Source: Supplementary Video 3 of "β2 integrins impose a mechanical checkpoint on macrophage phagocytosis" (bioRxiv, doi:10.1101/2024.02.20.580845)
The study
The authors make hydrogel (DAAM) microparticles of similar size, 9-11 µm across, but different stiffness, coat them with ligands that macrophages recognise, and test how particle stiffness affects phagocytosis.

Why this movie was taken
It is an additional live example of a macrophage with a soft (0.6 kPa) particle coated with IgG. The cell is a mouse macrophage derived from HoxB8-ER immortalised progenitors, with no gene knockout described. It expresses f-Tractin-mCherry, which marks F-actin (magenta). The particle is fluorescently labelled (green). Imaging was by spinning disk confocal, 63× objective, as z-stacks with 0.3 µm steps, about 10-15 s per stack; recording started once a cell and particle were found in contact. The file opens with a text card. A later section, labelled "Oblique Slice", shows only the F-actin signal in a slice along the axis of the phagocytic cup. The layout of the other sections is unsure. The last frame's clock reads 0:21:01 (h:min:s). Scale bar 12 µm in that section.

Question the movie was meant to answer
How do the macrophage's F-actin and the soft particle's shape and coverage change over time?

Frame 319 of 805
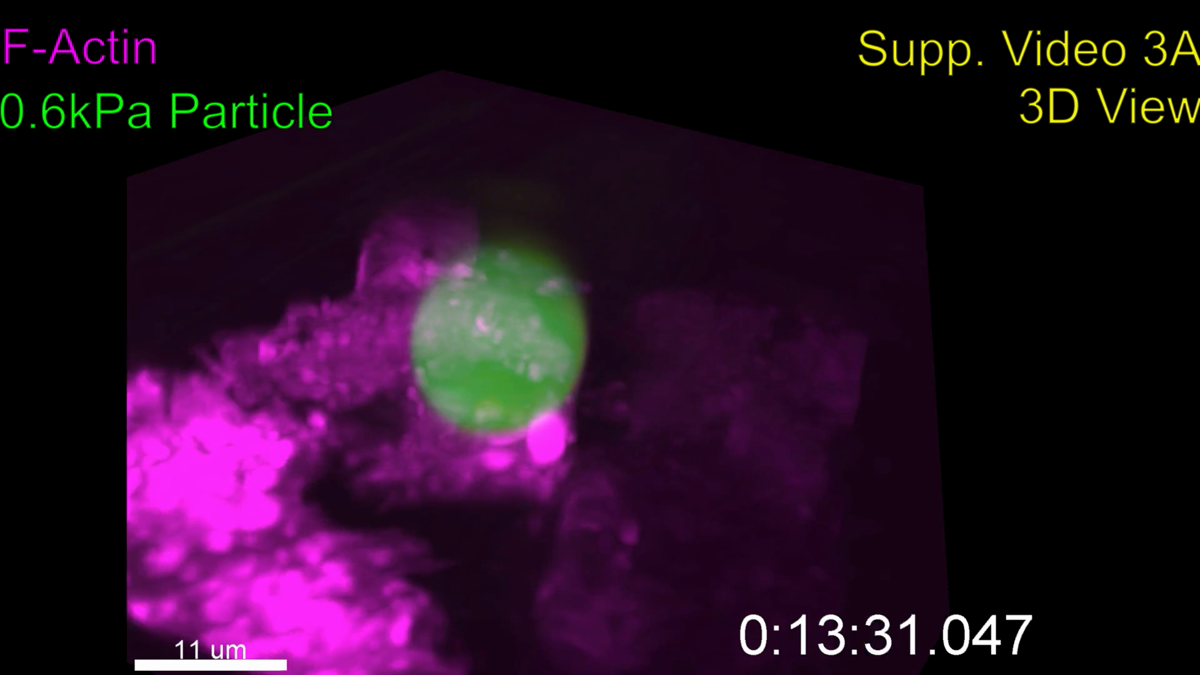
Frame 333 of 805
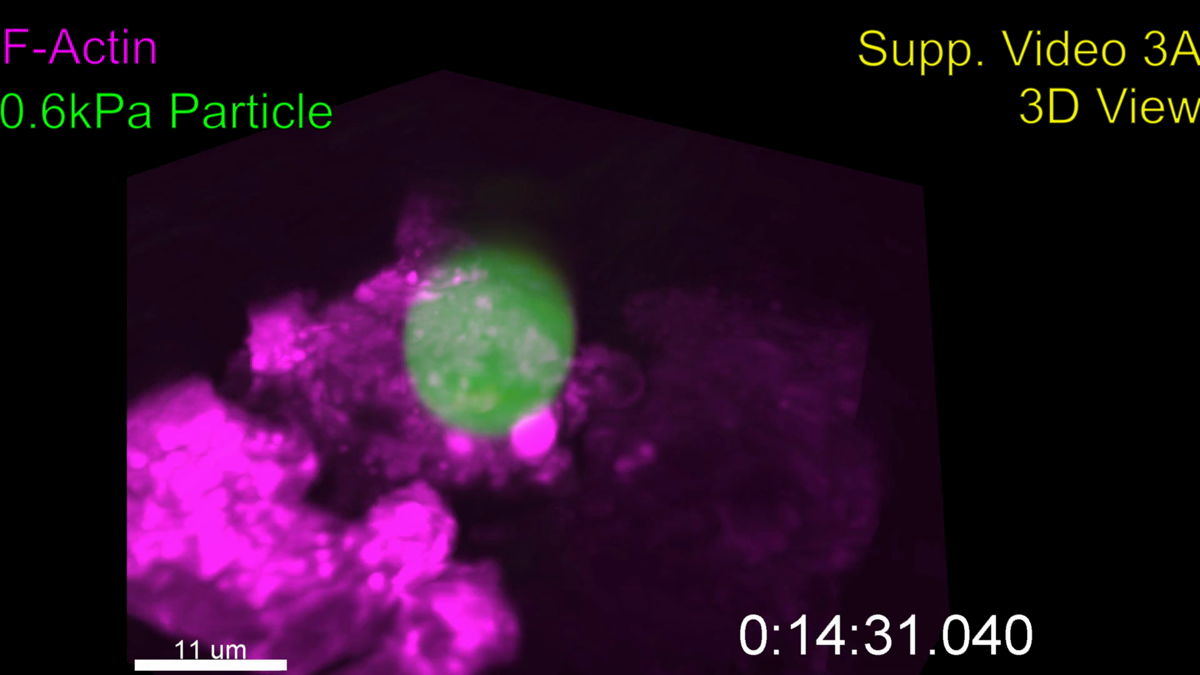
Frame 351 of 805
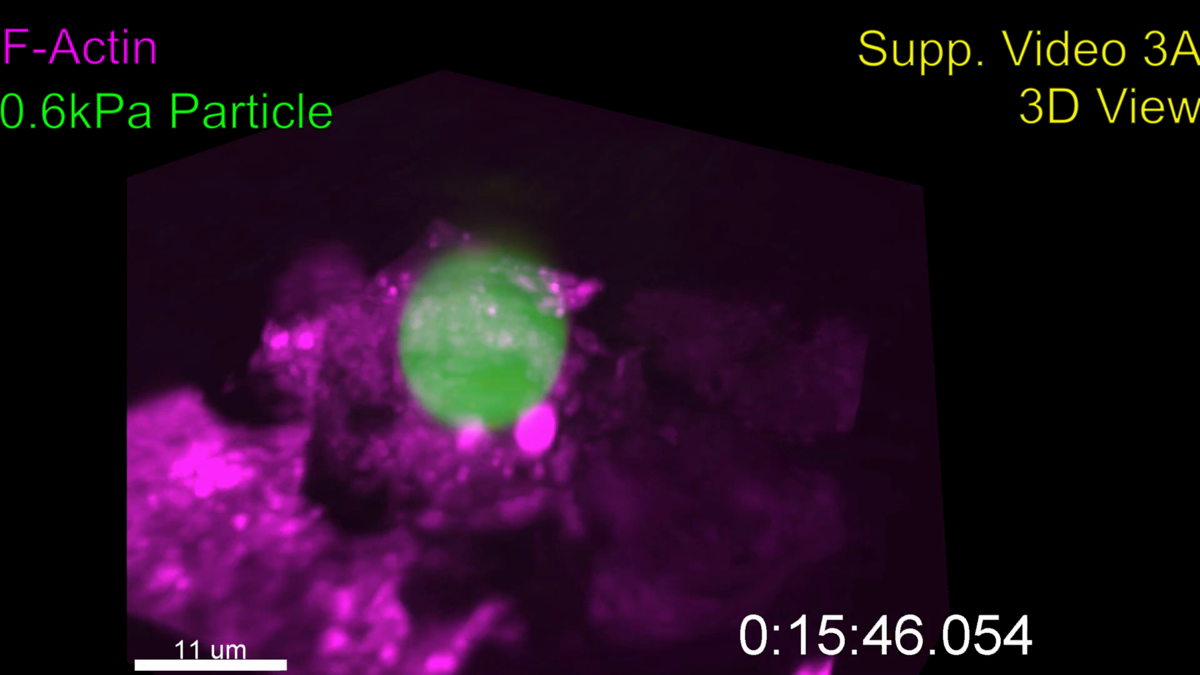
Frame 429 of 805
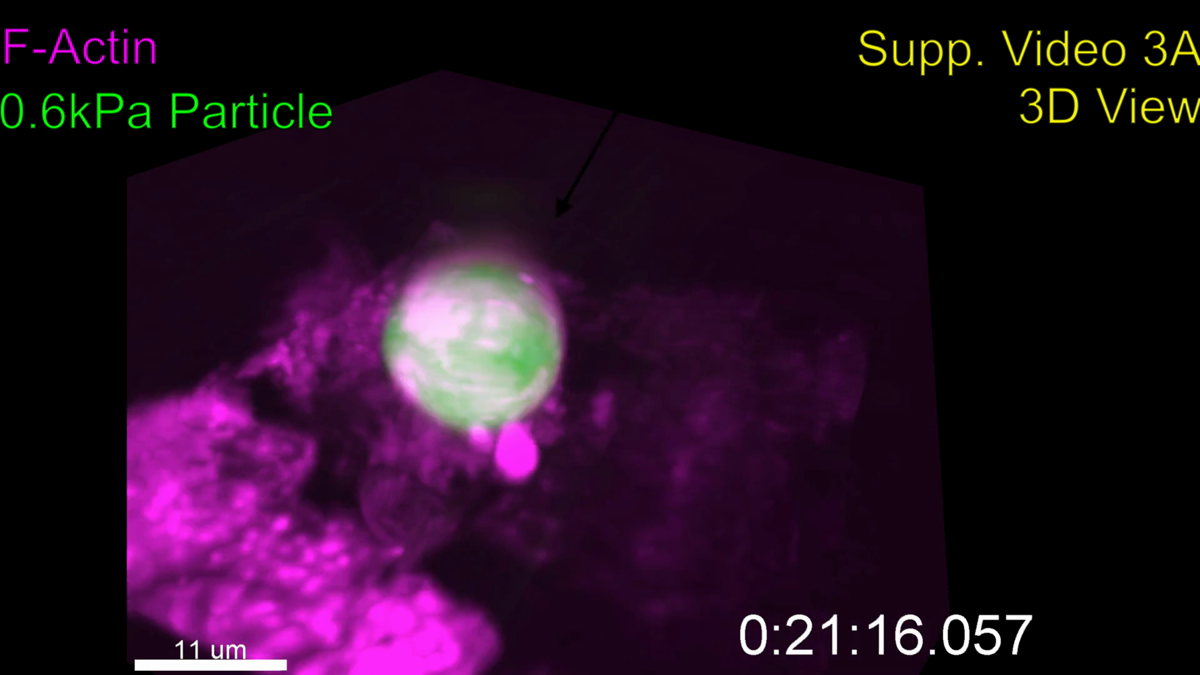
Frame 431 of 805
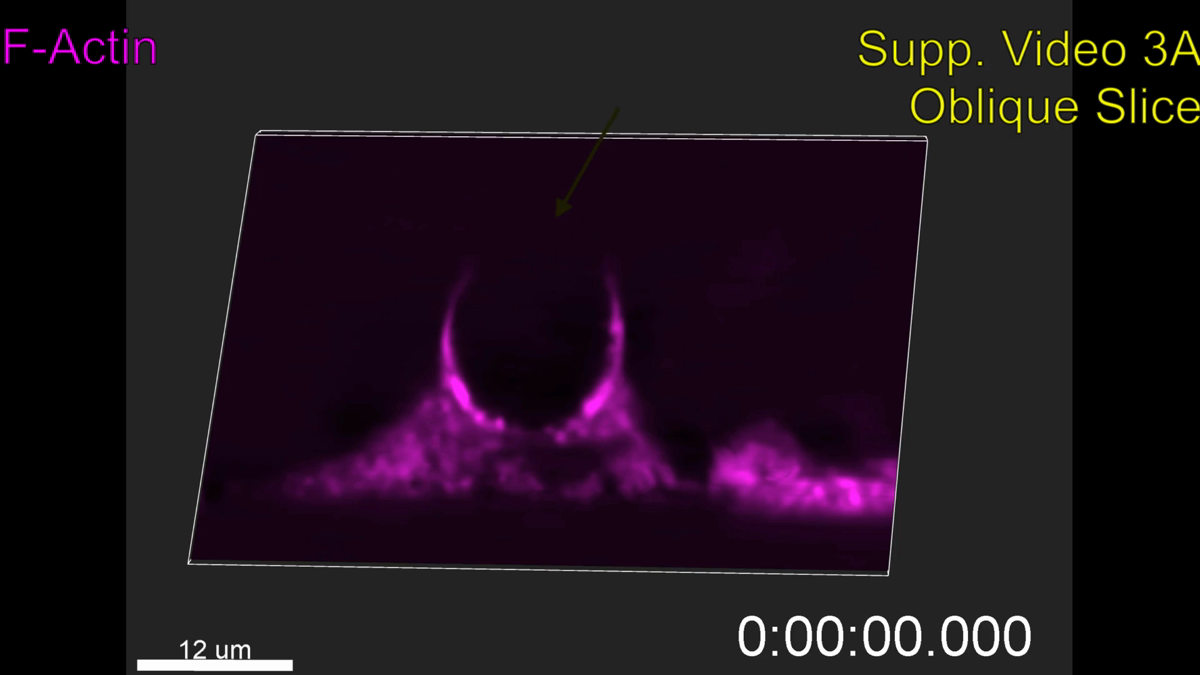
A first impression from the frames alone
Repeated F-actin coats flare around the particle minutes after apparent closure. Seen: after a quiet period, patches or coats brighten near 18:16, 19:16-19:46 and 21:00-21:16. The slice shows a nearly complete ring at about 19:46-20:01 that fades and re-forms by 20:46-21:01, set apart from the outer edge of the host. Known: actin flashes occur on some sealed phagosomes but were rare on IgG beads in one study (PMC2920849). Inference: a large, soft, compliant cargo may favour repeated flashes, perhaps as continued mechanical probing or a delay to phagosome maturation.

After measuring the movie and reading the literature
Actin returns around an engulfed gel particle
In the one movie where a soft gel ball becomes covered by a macrophage, the actin coat fades for several minutes and then returns around the ball at least twice; one of two stiff balls that could be judged did something similar, so softness is not required.

Three tests this claim needs cannot be run on these files: whether the particle is sealed in, whether the actin is newly assembled, and whether the phagosome matures. The one that could be run, stiff against soft, came out against softness as a requirement.

What is seen. A macrophage stalls on a soft IgG-coated gel particle and then covers it. In the F-actin slice the rim is complete by about 10:30 and the bright cup actin has gone. The particle surface then stays dim for about six minutes (blue mean 105.9 +/- 7.1, 26 stacks). F-actin returns from 18:01 to 19:46, falls to baseline at 20:01-20:31, and rises strongly at 20:46-21:16 (z up to 6.1 and 12.2). The slice agrees: rim 71-76, then 110, 73 and 114, with the cell's own cytoplasm at 104-115. The first episode has two peaks in 3D, but the slice does not fall between them, so I count at least two episodes, possibly three. The last is cut off by the end. Patches begin locally and reappear elsewhere on the particle, in a ring apart from the outer cortex.

What weakens it. The neighbouring cell also brightened at two of these times, although it fluctuates throughout and the host cytoplasm did not. Particle green rose a few percent with the flares, probably from blended rendering.

Stiff particles. One of two evaluable 18 kPa targets flares too: Video 1C at 4:15-4:45 and, weakly, at 5:45, with a crescent against the particle inside a separate cell edge. Its dim stage is only two stacks. Video 1B shows none, nor does a second particle in 1C after 2:15. Video 1A ends too soon, and Video 2 does not complete. One of one soft and one of two stiff cannot give rates.

Best explanation: phagosomal actin flashes (about 75%). Cup actin re-forming through a small pore remains possible (about 15%). Probing, squeezing or delayed maturation are untested.

The preprint says only that phagocytosis completed. The passages and figures I opened (3, 6, S4) do not describe actin after closure. Flashes repeating in waves are reviewed in PMC7946854. PMC2920849 shows repeated cages on Cryptococcus phagosomes and finds flashes extremely rare on IgG beads. What is left as new is the setting: large hydrogel cargo, one soft and one stiff. Counting flashes after antibody-verified closure, across size and stiffness, would decide the rest.

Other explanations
1. Soft, compliant cargo favours repeated flashes (first reader), about 10%. Against: the 18 kPa particle of 1C flares twice. For: 1 of 1 soft against 1 of 2 stiff cannot exclude a difference in rate, and the soft flares are the larger set.

2. Incomplete closure, with cup actin re-forming through a small pore, about 15%. For: no sealing assay; ruffles touch the top at 20:16-20:31. Against: the rim looks continuous for about 8 min, and the first flare begins at the lower front.

3. Surface ruffles or cortex in projection, under 5% for the large events. It does explain the small tufts at the top (frames 395-397). Against: slice and orthogonal views place the coat at the particle face.

4. Display gain, illumination or focus, about 3%. For: neighbour-cell signal rose at two of the times. Against: own-cell cytoplasm in the same slice is flat (104-115), and the neighbour varies as much at other times.

5. Bleed-through from the particle, under 2%. Disc green does rise a few percent in flares, but the slice is the F-actin signal alone and the particle interior stays dark.

6. Function (delayed maturation, probing, squeezing): untested, no probability given.

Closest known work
Nearest opened: PMC7946854 (opened), a review describing 'actin-flashing': transient actin around phagosomes, repeating in waves, more frequent with cargo overload, proposed to block lysosome fusion. It cites Liebl & Griffiths 2009, which I did not read. Same: repeated transient coats on phagosomes. Differs: no 9-11 µm hydrogel and no stiffness comparison.

PMC2920849 (opened): repeated 3D actin cages on Cryptococcus phagosomes, Arp2/3-dependent, following permeabilisation; extremely rare on latex and IgG-latex beads. Differs: living yeast, 18 h filming, sealing probe used.

Poirier et al. 2020 (flashes deforming phagosome contents): recalled only, not found by searches, not read. A lead, and possibly closest for deformable cargo.

Also opened, no flash passage returned: PMC12273632, PMC7984381.

Left as new: only the setting, large IgG hydrogel particles, one soft and one stiff, within minutes of coverage.

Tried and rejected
The first ring tracker crashed and was rewritten. Cavity area and vertical/horizontal ratio were too noisy (1.02-1.05 at 19:16-19:46), and the green mask is mixed with magenta in the rendering, so no claim is made that flashes reshape or shrink the particle. Red was replaced by blue for the disc, because green particle rendering adds a red baseline. Softness as a requirement was rejected after Video 1C. 'Three flashes' was narrowed to at least two, because the slice does not return to baseline between the first two. My earlier statement that green only rises slowly was wrong: it also steps up a few percent during flares.

